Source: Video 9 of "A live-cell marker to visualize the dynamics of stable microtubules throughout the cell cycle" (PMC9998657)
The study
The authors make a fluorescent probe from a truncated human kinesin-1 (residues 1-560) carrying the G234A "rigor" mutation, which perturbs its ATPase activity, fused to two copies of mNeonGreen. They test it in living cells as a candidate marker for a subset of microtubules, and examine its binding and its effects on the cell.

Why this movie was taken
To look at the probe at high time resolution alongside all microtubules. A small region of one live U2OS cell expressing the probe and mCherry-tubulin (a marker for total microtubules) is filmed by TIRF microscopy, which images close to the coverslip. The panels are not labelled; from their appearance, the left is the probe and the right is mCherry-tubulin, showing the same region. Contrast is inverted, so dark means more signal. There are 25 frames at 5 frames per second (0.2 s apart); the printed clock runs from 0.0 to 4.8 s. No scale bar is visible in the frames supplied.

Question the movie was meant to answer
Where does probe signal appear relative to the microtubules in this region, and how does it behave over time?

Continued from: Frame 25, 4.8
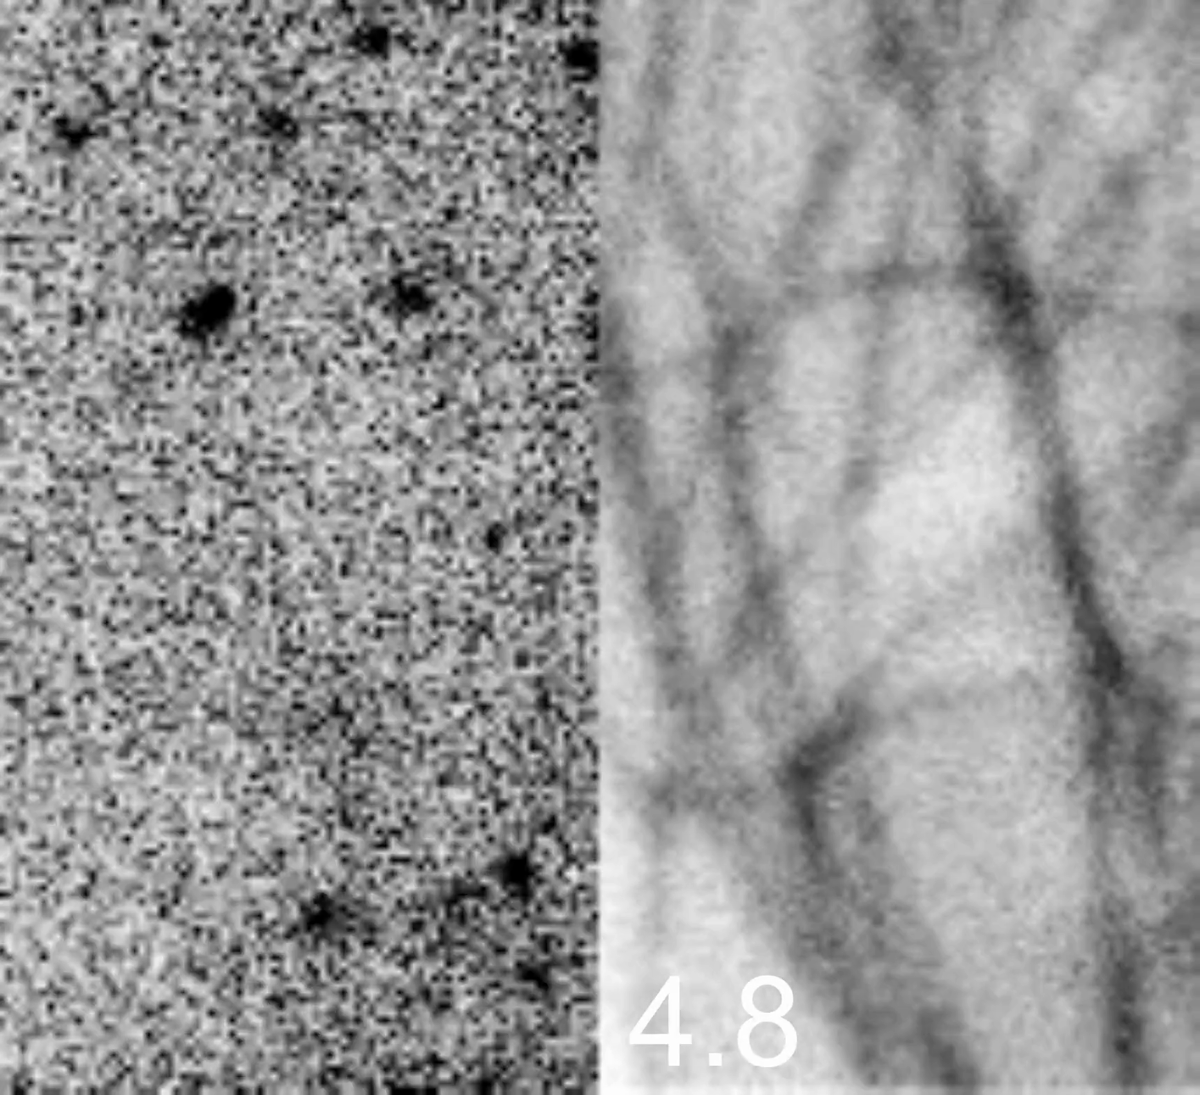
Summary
Microtubules supply a lattice of binding sites, and the G234A probe exchanges between that lattice and an unbound pool. At 0.0 s it occupies about ten spots, including the dense crossing and a broad cluster on the thick track. The crossing empties by 0.4 s. The cluster resolves into two spots by 1.2 s, falls to one by 1.8 s and is gone by 2.8 s, as expected if several probes leave separately. Landings and losses roughly balance: mostly 8–13 puncta are visible in every frame. Both vacated sites refill, the crossing at 2.0 and again from about 3.2 s, strongly at 4.4 s, and the cluster site from 3.4 to 4.4 s. About half of the roughly 70 puncta that can be followed show for one frame, while a few sites stay occupied for 2.6–3.4 s and one at the upper edge for the whole movie. No clear sustained run appears, consistent with impaired stepping. The background grain coarsens over time and the upper-edge punctum weakens relative to it, probably because bleaching was compensated in the display, so bleaching contributes to some losses.

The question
The movie answers this mostly. Probe appears as scattered puncta that match the microtubules better than chance, best after shifting one channel by about half a spot width, so the channels are probably slightly misaligned. No filament is continuously coated. It behaves as repeated landing, holding and loss on filaments that mostly stay put: the punctum pattern is largely replaced within about a second. In another TIRF movie of this study (Video 2), the probe lines a few microtubules along their length in a pattern still recognisable about 10 s later, and later work describes it as preferring stable, often acetylated microtubules [PMC11471893]. The sparse, brief binding here may therefore be sampling of microtubules outside that subset; that is a guess, because no stability marker is shown and expression or exposure may differ. Bleaching, blinking and unbinding cannot be separated for single puncta, and short slips or fast movements remain possible.

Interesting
1. Probe dwells differ widely. The upper-edge punctum is present in all 25 frames and creeps by less than its width, far slower than the 0.83 µm/s of active kinesin-1 in COS cells [PMC2749942]. It could be a tightly held probe on a shifting filament, or an aggregate. Its persistence is clear, its cause unknown. Longer single-molecule tracking, with bleaching controls and alignment to tubulin, would test this.

2. Two places on the thick track are reused: the dense crossing and the cluster site, where the punctum returning at 3.4 s sits within a fraction of a spot width of the one lost by 2.8 s. More overlapping lattice may simply offer more sites, blinking could imitate a return, or the lattice there may bind better. Reuse of the positions is clear; special affinity is a guess. Landing rates per unit tubulin, followed by acetylation or detyrosination staining of the same cell, would help separate these.

3. The thin filament arching to the dense crossing bows outward by roughly 0.3 µm between 0.6 and 1.0 s, stays bowed until about 3.4 s and is nearly back by 4.6 s. Motor forces or cytoplasmic motion could bend it elastically. The movement is clear, its cause unknown. Filament tracking with dynein or myosin inhibition, and in probe-free cells, would test this.

